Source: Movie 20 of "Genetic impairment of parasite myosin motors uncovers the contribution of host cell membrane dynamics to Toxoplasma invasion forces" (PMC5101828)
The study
The authors film Toxoplasma tachyzoites, with or without particular myosin motors, in contact with cultured mammalian cells. They follow the host plasma membrane and host actin with fluorescent reporters, to test what parasite and host each do during invasion. Myosin A (MyoA) is a parasite motor thought to supply force for entry.

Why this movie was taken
To follow host F-actin during one interaction between a ΔMyoA tachyzoite (lacking MyoA) and a live human U2OS osteosarcoma cell transiently expressing LifeAct-GFP, a probe that binds F-actin. Only the host cell carries the probe. Left panel: one channel in grey, apparently LifeAct-GFP alone. Right panel: the same field in transmitted light (DIC) with LifeAct-GFP in green. Spinning-disk microscope; 335 frames; the printed clock, read as min:s, runs from 00:00.000 to 11:18.250, so about 2 s per frame on average. Scale bar 5 µm. The first and last frames carry no label marking the parasite of interest.

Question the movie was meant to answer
Where is host F-actin relative to the parasite, how does it change over time, and what happens to the parasite?

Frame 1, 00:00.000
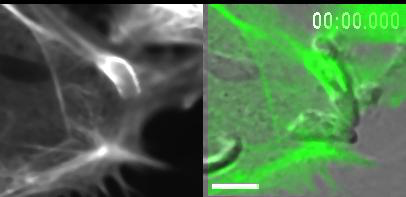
A Toxoplasma tachyzoite normally enters a host cell in well under a minute. It secretes RON proteins into the host membrane, grips them through AMA1 at a ring-shaped moving junction, and uses its own actin and MyoA to drive itself through into a vacuole folded from host membrane. Host actin can gather at this junction. Without MyoA, parasites in other work enter less often and more slowly, so the movie asks what host actin does around such a parasite: anchor it, help enclose it, or squeeze it. LifeAct-GFP is only in the host, so the parasite itself is unlabelled and must be inferred from DIC and from the shape of the actin around it.

The U2OS cell has already assembled dense F-actin into a sleeve, closed at one end, where it meets a stress-fibre-like bundle, and open at the other. The sleeve is about 5 µm long and 2 µm wide, close to a tachyzoite's width, and its lumen is dim. It probably encases the front of a partly entered parasite, with the rear extending from the open end along the curved body seen in DIC. Entry therefore seems to have begun before filming, although one frame cannot show movement or whether this actin pushes, holds or merely coats. Elsewhere, the cell keeps thin cables, a thick contractile-looking edge bundle and short protrusions.

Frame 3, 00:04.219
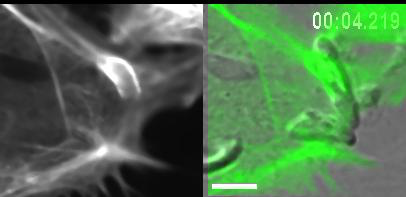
The host holds its F-actin sleeve essentially unchanged over these four seconds, and the parasite makes no visible progress. The sleeve keeps its length, width, open mouth and link to the actin bundle, while the curved body in DIC still extends from the mouth to about the same rear position. In other work, wild-type tachyzoites enter at a few tenths of a micrometre per second, so a body moving at that rate should have shifted by about 1 µm. The lack of movement fits slow or stalled entry without MyoA, but the interval is too short to tell a pause from a lasting arrest. Steady LifeAct signal does not mean the filaments are inert, because assembly and disassembly may be balanced.

A rounded structure beside the closed end looks slightly more elongated in DIC, but its identity is unclear. A small actin-rich protrusion across the cell-free gap dims and draws back slightly, probably through ordinary edge turnover.

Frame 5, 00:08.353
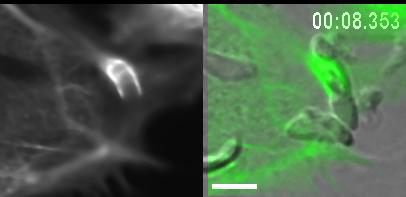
The host still holds its F-actin sleeve around the front of the parasite, and neither has visibly advanced. The sleeve's walls and open mouth stay in place, and about 4 µm of the parasite remains outside. Fibres and edge bundles dim together across the host while the parasites sharpen in DIC, so the focal plane has probably moved up, away from the basal stress fibres; this is not evidence of disassembly. The sleeve stays bright at this level, so the host has built actin up around the parasite's body, not just beneath it.

This plane also resolves a faint actin band across the lumen near the closed end, setting off a rounded dim space. It could be a ring or fold around the parasite's front, but the refocusing means it need not be newly formed.

The parasite's rear now looks distinct from a second body, probably another tachyzoite, lying across it, so the earlier outline of one long curved body probably merged the two.

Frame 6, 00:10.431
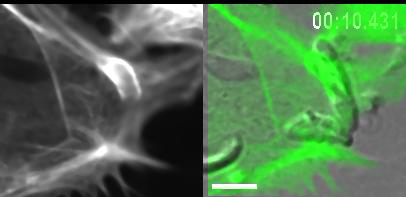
The host keeps its F-actin sleeve in place around the parasite's front, and entry still makes no measurable progress: the mouth has not shifted and the parasite's rear still extends outside. Stress fibres and edge bundles have sharpened again within two seconds, and the parasites' DIC outlines have changed with them. This supports a focal shift back toward the cell base as the cause of the earlier dimming, since rebuilding so many cables in the same places this fast is unlikely.

The sleeve's walls appear at both levels, so the host actin has depth along the parasite's sides. At this lower level, its closed end runs into the thick actin bundle, a link that could anchor the sleeve or transmit tension, though neither is shown. The faint cross-band is no longer distinct and the wall on the cell-body side looks thicker; both probably reflect the plane viewed, rather than a ring dissolving or new actin assembly.

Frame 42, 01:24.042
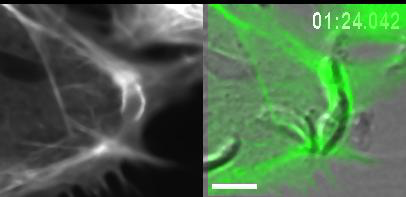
The host actin sleeve and the parasite move together, but entry does not progress. The sleeve's mouth has crept toward the parasite's rear since filming began, covering about 1 µm by 00:35 and nearly 2 µm more by 01:24, fastest between about 00:40 and 01:00. The rear moves outward too and swings toward the cell body, leaving about 4 µm exposed as before. Nearby cables stay put, so this is local movement. The shared shift suggests that actin and parasite are mechanically coupled, as a moving junction would allow; host contraction, parasite bending or backward slipping could each drive it.

The sleeve's walls are thinner and its mouth slightly narrower, consistent with remodelling or tightening, although no squeezing force is shown. The rounded structure beyond the closed end now looks like the outer end of a separate crescent-shaped body, which overlaps the dense cap and meets the front of the held parasite. Part of what looked like one long sleeved body was therefore probably a neighbour. The body lying across the rear pivots separately without a sleeve, which adds a further tachyzoite to the group.

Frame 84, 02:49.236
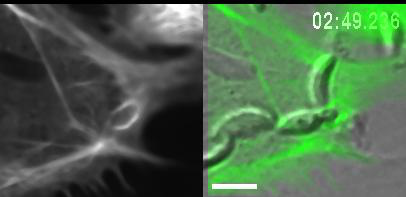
The host actin sleeve swings and slides with the lower parasite, staying coupled to it while remodelling into a smaller, more closed loop around its front. Over about 70 seconds this parasite's rear sweeps nearly 6 µm toward the cell body while its front moves less than 2 µm. The loop's walls stay about as bright as before, while the dense actin cap beyond them mostly fades and nearby cables persist. This suggests local disassembly or dispersal of the cap, although focus may contribute.

The parasite's front now narrows abruptly at the loop's mouth, leaving a knob about 1 µm wide inside the loop, and dark granules stand out inside its body. The constriction sits where a junction would be expected. Host squeezing, twisting by the parasite or injury could explain it; the actin signal cannot show force. Entry has not visibly advanced.

The crescent stays behind as the held parasite swings away, which confirms that it is a separate tachyzoite. The second parasite stays touching the held one end to end as their V opens, so the two may be joined at their rears, and its movement could be pulling on the held one.

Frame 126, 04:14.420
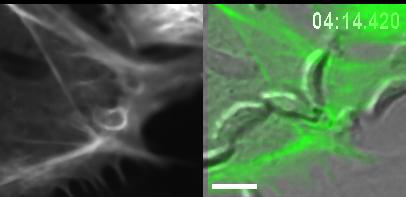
The host keeps hold of the parasite's front while the rest of the body pivots around it, so the two stay coupled but entry still does not advance. The parasite's rear swings a further 3–4 µm while its front shifts only about 1 µm. The body now tapers into a longer neck, well under 1 µm wide, running into the actin, as if twisted or stretched between a fixed front and a moving rear; host squeezing at the junction could also narrow it. Another ΔMyoA tachyzoite passes directly over the held front between about 03:13 and 03:27 and goes on, so a push from it is a further possible cause. It does not visibly acquire a sleeve. The neighbour joined end to end moves with the held parasite's rear and now overlaps it, which still fits a link between them.

The host sleeve shortens from an oval into a rounder loop, mostly after about 03:31, with one wall thickening and faint arms trailing toward the parasite's body. That suggests local actin remodelling rather than simple fading, though a tilted loop could look similar. A second, roughly 1 µm actin ring persists near the stationary crescent from about 03:17, but its relation to any parasite is unclear.

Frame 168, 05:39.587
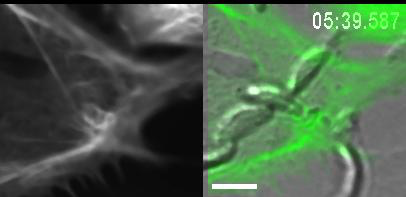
The host reshapes its actin pocket around the held parasite's front, and entry still does not advance. A second lobe becomes distinct by about 04:42; the far, round loop then shrinks to a knob, while the arms nearer the parasite close into a U around a dim space, clearest by 05:39. Nearby cables persist, so this is local remodelling or folding of the pocket rather than general actin loss; tilt and overlapping basal fibres could contribute.

The actin and the parasite's rear both shift about 2 µm toward the cell body, so they still seem coupled. The neck becomes harder to follow, and the rear end turns bright in DIC, as if lifting off the host. Bending, further constriction or partial withdrawal could each do this; release is not shown. The crescent swings its lower end onto the held parasite between about 04:36 and 04:55, so crowding may add force.

The second small actin ring blurs into a streak. Meanwhile, another tachyzoite skirts the host edge, briefly standing on end, without visibly gathering actin: passing contact alone does not build a sleeve.

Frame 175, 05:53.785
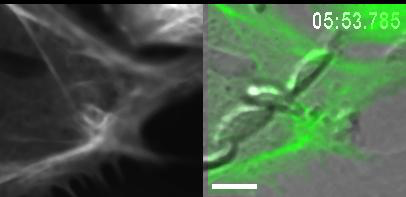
The host keeps its actin pocket at the held parasite's front, and entry remains stalled: over these 14 seconds, the parasite's rear and neighbours barely move. The cell-body-side lobe still encloses a small dim space about 1 µm across, while the other lobe flattens from a knob into a straighter arm. This looks like slow local rearrangement, or slight tilt, rather than release.

The tachyzoite skirting the host edge leaves, covering about 5 µm in the first four seconds, then lingering before disappearing from view. That is over 1 µm per second, several times the average gliding speed of about 0.2 µm per second reported for parasites lacking MyoA (PMC3954763). Passive drift after losing adhesion is therefore more likely than gliding by another motor. The host edge shows no new actin and no pulled-out strand where it had been, so this contact was probably weak and never formed a junction, unlike the persistent hold on its neighbour.

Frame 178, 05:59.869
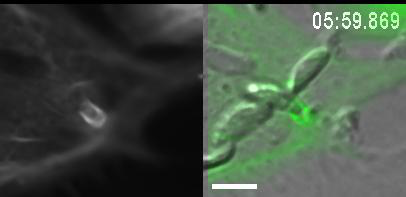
The host still holds an actin cup around the parasite's front, and the cup clearly sits above the basal cytoskeleton. Stress fibres and edge protrusions sharpen across the cell at about 05:55 while the cup disappears, then blur as it returns within two seconds. That is a focal sweep down and up, not disassembly and rebuilding. At the higher level the cup is a smooth U about 3 µm long and 1.5–2 µm wide, closed at its far end and open toward the point where the parasites converge. The bodies barely move, so entry remains stalled.

Much of the two-lobed look of the past minute probably came from lower planes, where the cup's edge overlapped basal fibres, and the straight arm was probably one of these. A direct anchor to the thick bundle is also less certain. The host is probably maintaining cortical actin around an indentation of its upper membrane, but whether the parasite's tip still fills it is not resolved here.

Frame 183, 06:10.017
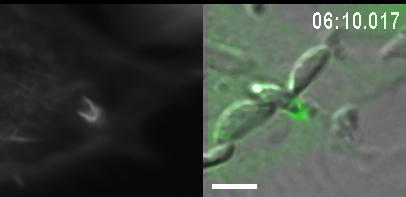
The host keeps its actin cup at the parasite's front, and entry stays stalled: the cup and the converging parasites hardly change until about 06:06. By 06:08 the cup has become a shorter V, about 2 µm long, with its closed end roughly 0.5 µm nearer the parasites and its mouth almost unmoved. The host's edge bundle and other actin dim in the same step while the parasite bodies sharpen in DIC, so most of this is probably another upward focal shift, not sudden contraction or disassembly.

If so, the two levels suggest a pocket that slopes down into the host, with its mouth higher than its closed end, as expected where a parasite indents the upper surface. Real shortening of the cup cannot be excluded until the lower plane returns. A small dark profile now sits in the mouth of the V, possibly the narrowed parasite tip still lodged there, but DIC shading at the pocket's rim could look the same.

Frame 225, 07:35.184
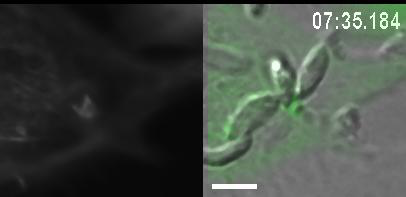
The held parasite tips upright on its front while the host's actin cup closes and shrinks, and no parasite enters. This is the slender tachyzoite with the bright, raised rear, followed continuously since it was first gripped. Its narrowed front still fits into the V until about 06:50. Its rear meanwhile swings by roughly 45°, mostly between 06:24 and 06:52, and the body then looks foreshortened, as if standing on its front.

The V narrows, its dim lumen fills with LifeAct signal by about 07:06–07:20, and by 07:35 only a ragged patch about 2 µm across remains, drawn almost 1 µm toward the parasites. A small upward step in focus-dependent signal near 06:55 passes by 07:10, yet the lumen stays filled. The cup's signal halves over the interval while the nearby edge bundle hardly changes, so bleaching or refocusing alone is a poor explanation. Probably the membrane pocket is closing as the tip slips back, with actin disassembling around it, but tilt hides the moment of withdrawal.

Another tachyzoite slides about 2 µm against the large parasite's outer end, where a small LifeAct spot becomes clear by 07:35; this could be a local host response to contact, though nothing shows a new junction.

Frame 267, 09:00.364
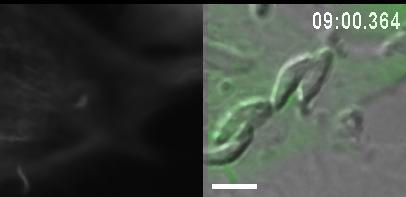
The host reduces its actin cup to a remnant along one flank of the held parasite's front, and no parasite goes in. By 08:03 the ragged patch has thinned to a crescent about 2.5 µm long, following the parasite's tapered lower end. It fades until about 08:36, then holds as a remnant 1.5–2 µm long. The nearby edge bundle changes by less than a tenth, so the loss is local. The held parasite lies down against its neighbour between 07:49 and 08:03, and its body now rests along the host surface with actin on one side only and no enclosing lumen. Its front has therefore probably slipped out of the pocket, leaving filaments to disassemble without replacement. It stays next to the remnant, so contact persists.

The neighbour's own lower end is drawn out toward a particle about 1 µm wide on the host, as if stuck there. The large parasite shifts about 1 µm away from the remnant, and another climbs over its outer end. The LifeAct spot there changes shape but forms no lasting sleeve, which favours a contact response over a new junction. Separately, the host lengthens a thin edge protrusion, so its actin assembly remains active elsewhere.

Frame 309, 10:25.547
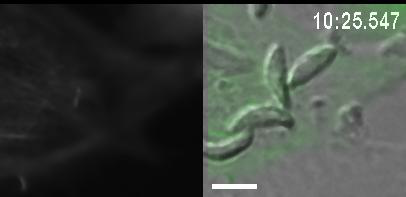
The large tachyzoite moves independently of what is left of the host's actin cup, while the held parasite keeps its tapered front beside it. At about 09:02 the neighbour's drawn-out lower end springs back, leaving the particle on the host, as if a weak adhesion had given way. Little else changes until about 09:43. Then the large tachyzoite slides 2–3 µm lengthwise within about 30 seconds, carrying its inner end past the convergence. The held parasite swings upright by about 40° around its lower end, and over this time the LifeAct remnant moves only about 0.5 µm. The pivot point and the remnant thus stay together, which fits local adhesion of the front even though no pocket encloses it. Residual gliding by other motors or pushing by neighbours could move the bodies; neither sinks into the host.

The host remodels the remnant from a small triangular patch into a thin, faint streak about 2 µm long along the held parasite's lower end. It is probably a closing membrane fold or residual cortical actin, with no lumen resolved. The LifeAct spot at the large parasite's outer end fades as that parasite slides away, which fits transient contact rather than a junction, though a fibre lies nearby.

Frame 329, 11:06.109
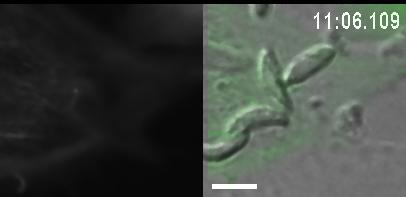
The host loses most of its last actin streak at the failed entry site, while the slender, formerly held tachyzoite stays tethered by its tapered lower end. The LifeAct streak is steady until about 10:45, then shrinks to a spot well under 1 µm across with a barely visible tail. The spot, at the streak's upper end, keeps its brightness, and the nearby edge bundle dims only slightly, so filaments are probably lost along the streak rather than everywhere, although a small focal change could hide some of it. No ring or lumen reappears, so a new entry attempt is unlikely.

The slender parasite leans about 15° further toward the cell body, while its lower end shifts only about 0.5 µm, so surface adhesion probably persists without a cup. Its body looks thinner and its lower part more neck-like, which could mean rolling, bending or lasting deformation; with so little actin there, active squeezing is hard to argue.

At the host edge, a thin protrusion curls into a hook, so the host remains active or flexible there.

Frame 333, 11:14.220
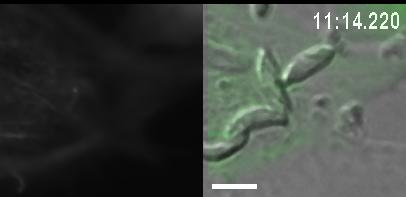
The host keeps a trace of actin beside the slender tachyzoite's tapered end, and the parasites stay in place without entering. Around 11:10 the host's stress fibres, edge bundle and short edge spikes all brighten within about two seconds, then nearly vanish by 11:12 and partly return by 11:14. This points to a focal sweep through the cell, since so much actin is unlikely to be rebuilt and lost that fast. The basal cytoskeleton is therefore still intact after failed entry.

At the basal level, fine curved filaments, one arc about 1–1.5 µm across, lie near the parasite's lower end. They form no clear sleeve and could be ordinary basal actin. That level also hid the cup at 05:55, so a missing sleeve there proves little. By 11:14 the edge bundle is back to its brightness before the sweep, yet only the small LifeAct spot reappears, without the earlier streak. This supports a real local loss of actin at the upper surface.

In the highest plane, at about 11:12, the slender body looks broad and evenly tapered, so its thinness in the last minute was probably mostly tilt and focus, not lasting deformation.

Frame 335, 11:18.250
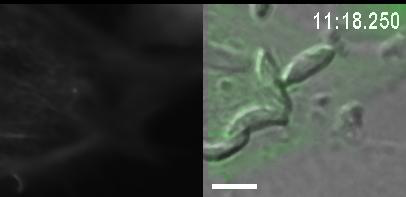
The host and parasites barely change over these last four seconds. The slender tachyzoite stays perched with its tapered end beside the small LifeAct spot, and no parasite enters. The spot holds its place while the faint tail below it becomes hard to see, a difference small enough to come from focus. The host's thin hooked protrusion at its edge shifts slightly, so it remains flexible.

The film therefore ends with the once-held parasite outside and almost no host actin where a sleeve once stood. Probably an entry attempt without MyoA stalled: the host kept an actin-lined pocket around the parasite's front for over six minutes, then lost it as the pocket closed, while surface adhesion persisted. Host actin accompanied the hold but did not complete entry. The front probably came out between about 06:50, when it still fitted the cup, and 08:03, when the body lay along the surface. Whether actin squeezed it out, or simply disassembled once the tip slipped back, stays open, because tilt hides the exact moment and LifeAct does not report force.

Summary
Toxoplasma normally drives itself through a moving junction into a host membrane vacuole. Here, a tachyzoite without MyoA appears to have started entry before filming and never completed it. At 00:00 the host had built an F-actin sleeve 4–5 µm long, open at one end, around the parasite's front and partly overlapping a neighbouring tachyzoite. From the start to 01:24, sleeve and parasite shifted together by about 3 µm, with about 4 µm of the parasite still exposed. By 02:49–04:14 the sleeve was a smaller loop, the parasite was pinched at its mouth, and the body pivoted around the held front. At 05:59–06:10 a cup remained above the basal cytoskeleton. Between about 06:24 and 08:03 the same parasite tipped upright and then lay down on the host surface, while the cup's lumen closed. A large drop in LifeAct at 05:55–06:08 is a change of focal plane, and slow bleaching is likely throughout. Within the later plane, however, the cup lost half its signal by 07:35 and about two thirds by 09:00, while the nearby edge bundle changed by less than a tenth, so the actin loss there is local. A tiny spot remained at 11:18.

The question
The movie answers this largely. Host F-actin lies along the sides of the inserted front, as a sleeve (00:00, 01:24). It later becomes a loop or cup (04:14, 05:59–06:50), then a remnant along one flank of the front (08:03–09:00) and a spot (11:18). The parasite can be followed throughout: no further entry is seen, its front probably leaves the pocket between about 06:50 and 08:03, and it ends outside but still adherent. In a companion film of a ΔMyoA tachyzoite that does enter a U2OS cell, the actin rim instead extends past the parasite's rear and closes within a few minutes. The movie does not resolve the moment of withdrawal, or whether actin squeezed the parasite out. It cannot show that missing MyoA caused the stall; other work finds that many such parasites enter in a stop-and-go way and some take almost 10 minutes (PMC3954763).

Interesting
1. Host actin coats several micrometres of the apparent pocket, rather than forming only a narrow junctional ring. In companion films of failed ΔMyoA entry, long plasma-membrane pockets form around the front and later shrink, so this actin probably lines such a pocket. I am fairly sure of the extent, less so of the meaning. Image RON4, host membrane and F-actin together in 3D, with wild-type parasites for comparison.

2. Sleeve and parasite move together early on (00:00–01:24), then the body pivots around the shrinking sleeve and narrows at its mouth (02:49–04:14). A persistent junction could transmit parasite twisting or host contraction. Coupling is likely. Constriction is plausible, since another ΔMyoA film shows a deep pinch before release, but tilt can mimic a neck, and a passing tachyzoite crossed the site at about 03:20. Test with a marked parasite surface, fast 3D imaging and acute inhibition of host actin or myosin II.

3. Several tachyzoites gather end to end beside the sleeve, while others pass without visibly gaining one. They may be incompletely separated siblings or adherent neighbours, and their pulling could disrupt entry. Confidence is low. Label parasite membranes and compare single parasites with clusters.

